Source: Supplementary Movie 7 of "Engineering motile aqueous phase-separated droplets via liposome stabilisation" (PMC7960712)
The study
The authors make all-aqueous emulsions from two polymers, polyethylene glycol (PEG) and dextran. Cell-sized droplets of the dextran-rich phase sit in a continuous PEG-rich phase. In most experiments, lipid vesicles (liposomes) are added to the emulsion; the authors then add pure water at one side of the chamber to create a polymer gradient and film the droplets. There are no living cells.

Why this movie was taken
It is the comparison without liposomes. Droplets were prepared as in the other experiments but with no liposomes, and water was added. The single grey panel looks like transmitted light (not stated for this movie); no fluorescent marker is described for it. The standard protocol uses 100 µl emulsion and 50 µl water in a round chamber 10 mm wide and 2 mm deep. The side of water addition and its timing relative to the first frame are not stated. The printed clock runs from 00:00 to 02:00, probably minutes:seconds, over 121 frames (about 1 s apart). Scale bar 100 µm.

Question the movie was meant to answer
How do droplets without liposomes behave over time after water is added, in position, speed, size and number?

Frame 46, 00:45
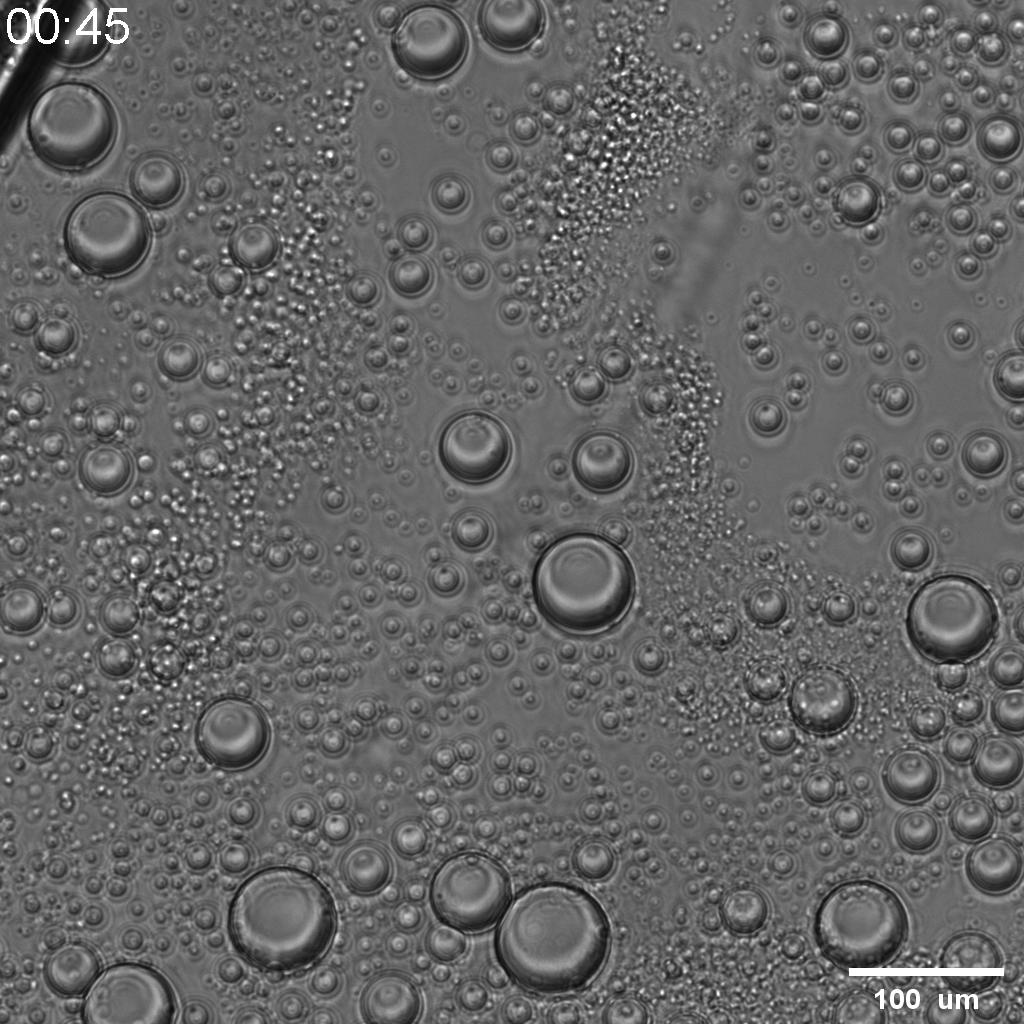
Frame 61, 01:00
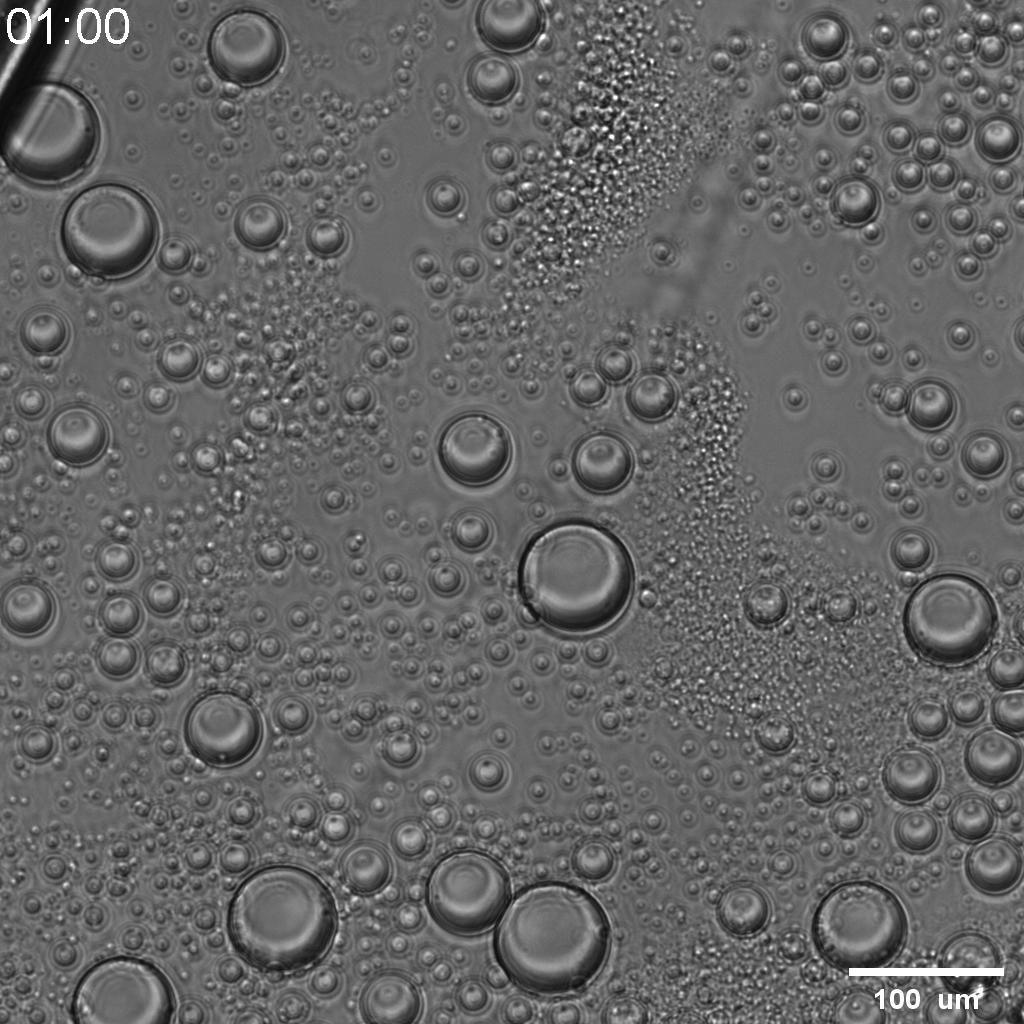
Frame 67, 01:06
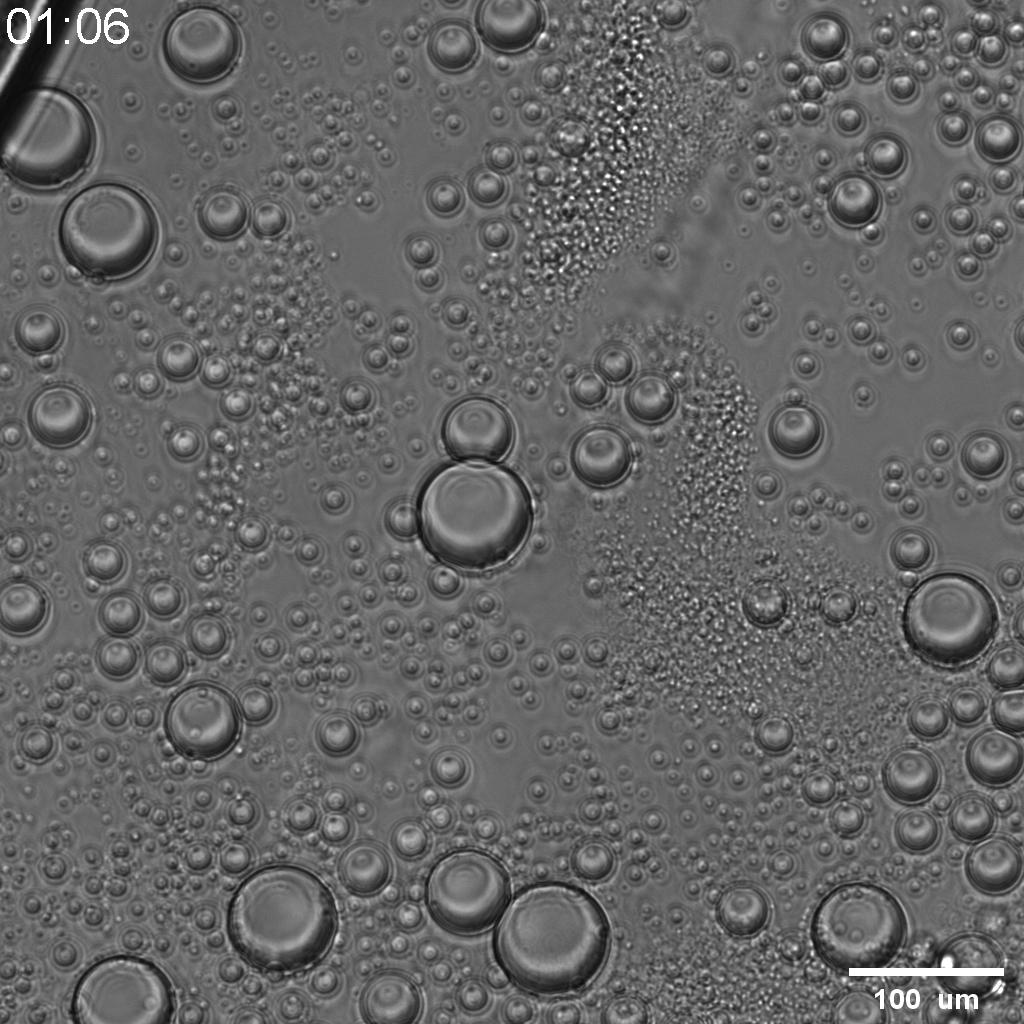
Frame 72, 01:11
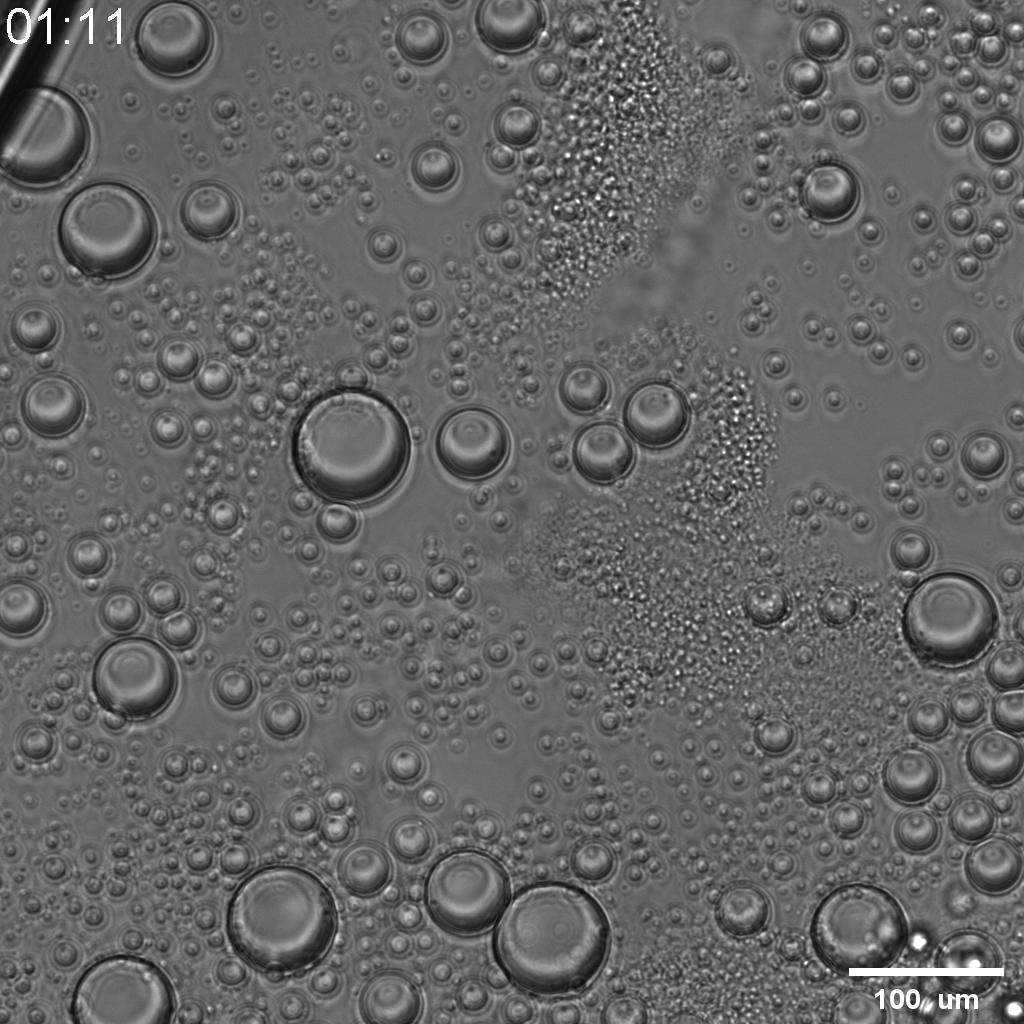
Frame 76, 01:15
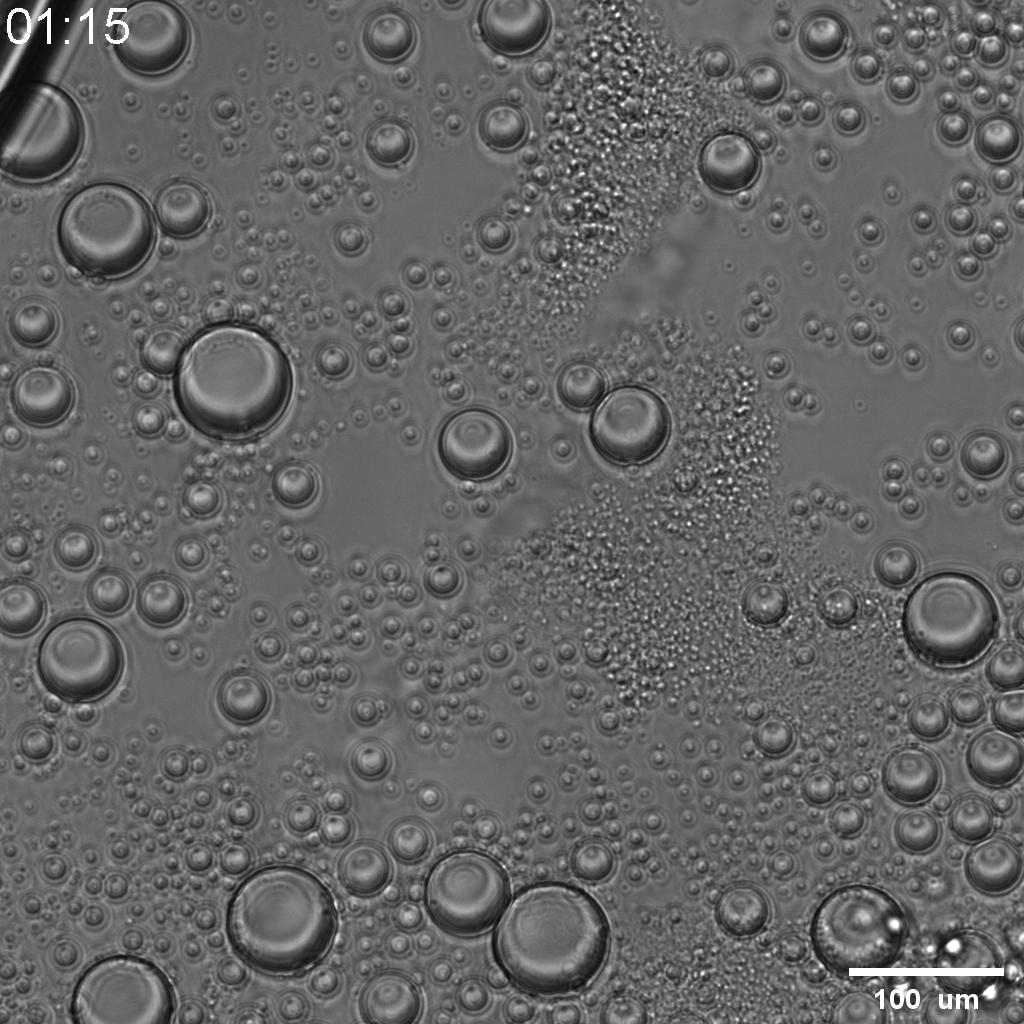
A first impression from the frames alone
Resting droplets are released one after another, each about when a fine-droplet swarm reaches it. Seen: four sizeable droplets near the centre rest and then set off along similar left or upper-left paths, at about 00:45, 01:01, 01:10-01:16 and 01:41. Before or at each departure the edge of the fine-droplet patch lies against or beside the droplet. The 46 µm droplet, for example, is touched by the patch from about 01:36 and leaves at 01:41. The lower-left droplet also starts at about 00:41-00:44, as the tail of the left band comes near. Earlier notes treat these starts as separate local events. Inference: the swarm edge may mark an advancing front (faster fluid, diluted polymer or lower floor adhesion) that mobilises droplets in order. Against this, two small droplets and the 67 µm droplet at the right border of the patch stay put, so the front cannot be sufficient alone.

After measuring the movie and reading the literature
Swarm arrival does not time droplet departures
In a water-diluted polymer emulsion, resting droplets set off one after another, but the arrival of a moving cloud of tiny droplets did not set when they left, and although five of six departures followed a visible merger, mergers are so common here that they cannot be called the trigger.

After water was added, uncoated dextran-rich droplets left their resting places one by one. The field does not drift. I confirm the five departures the reader listed and add a sixth at upper right.

The reader's rule, that each leaves about when the swarm reaches it, does not hold. Frame differencing maps the moving fine droplets and recovers the bands seen by eye. The right-centre droplet sat among moving specks for about 25 s. The upper central one ignored an earlier episode of movement. Two of six left without or before the swarm: the lower-left droplet was moving before dense specks arrived, and the upper-right one had no fine swarm beside it. Four of 29 tracked droplets spent 70-102 of 120 frames among moving material and were not carried off. There is still a weak association: against droplets resting at the same moment, departing ones had more movement around them 3-8 s earlier (mean rank 0.72, p=0.029, six events), weakening to 0.06-0.07 without one event.

By eye, a merger looked like a better precursor: five of six departures follow a visible fusion within about 4 s. The test this needs went against singling it out. The same matched comparison, using automatic size growth, gave mean rank 0.722 and p=0.027, no stronger than the swarm and equally fragile. Only three of six departing droplets show growth above 3% beforehand, and only 2 of 114 growth episodes were followed by departure within 5 s. That detector is noisy; it finds three known fusions but misses the upper central one and counts fit jitter, so it cannot dismiss fusion either. Several droplets also plainly fused and stayed.

What is seen is staggered release. What is inferred is that droplets are held near the floor against a gradient or flow, with fusion and local movement each possibly helping. Fluid speed, polymer gradient, height and cause are untested, and the claims cover six departures in one movie.

The paper attributes motion to an interfacial-tension gradient, with speed rising with diameter. Fig. 5 aligns uncoated droplets to a common start, and Supplementary Fig. 8 gives only maximum speed against diameter, so release times are not shown. Motion after coalescence in a gradient is known from simulated droplets on fibres. The other movies cannot test the swarm. This is a low-interest case of a known kind, with an unsettled trigger.

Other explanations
1. Advancing front releases droplets in order (first reader). For: rank 0.72, p=0.029, n=6. Against: lags run from about 25 s to negative, 2 of 6 leave without or before the swarm, 4 exposed droplets stay. About 8%.
2. Fusion is the usual release step. For: 5 of 6 by eye; rank 0.722, p=0.027. Against: right-centre has none; only 3 of 6 pass in the automatic test; significance goes when one of three events is dropped; most growth is not followed by departure; I looked for fusions knowing the departures. About 20%.
3. Local moving fluid raises the chance of departure, partly by bringing fusion partners. For: 4 in 720 exposed frames against 2 in 2092. Against: n=6, fragile. About 35% as a contributor, overlapping the best account.
4. Backfill of vacated space by fine droplets. Seen after the largest droplet leaves; cannot explain right-centre, long in the swarm. Contributes to the apparent following.
5. Camera or stage artefact: excluded, drift at most 0.2 px.

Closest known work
PMC7960712 (opened; source): same movie, Marangoni drive, speed rising with diameter; departure not linked to swarm or fusion.
PMC12961451 (opened by passages; nearest on motion after merging): simulated oil droplets on wettability-gradient fibres whose speed rises from zero after coalescence; fibres, gas and simulation, not aqueous emulsions.
What is left as new: only the staggered release of uncoated aqueous droplets, with no established trigger.
PMC9695122 (abstract only): onset of sliding against adhesion on an incline.
PMC4698694 (abstract only): coalescence-induced jumping in air.
PMC5386213 (abstract only): thermal Marangoni transport causing coalescence.
PMC11194826 (abstract only): particle diffusiophoresis in PEG gradients.

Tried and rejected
My first reading, that fusion and not the swarm is the precursor, is withdrawn as a conclusion after the matched test. Hough circle detection failed on shaded droplets (a check returned nothing). Ring-filter detection gave false circles in the swarm and broken tracks, so departures were settled by template tracking plus viewing frames. Bright-speck counts could not separate moving swarm from settled droplets; frame differencing replaced them and recovers the visible bands. Diameters fitted once a droplet moves are unreliable. The ring measure also counts passing large droplets. Engulfed droplets were censored by eye.

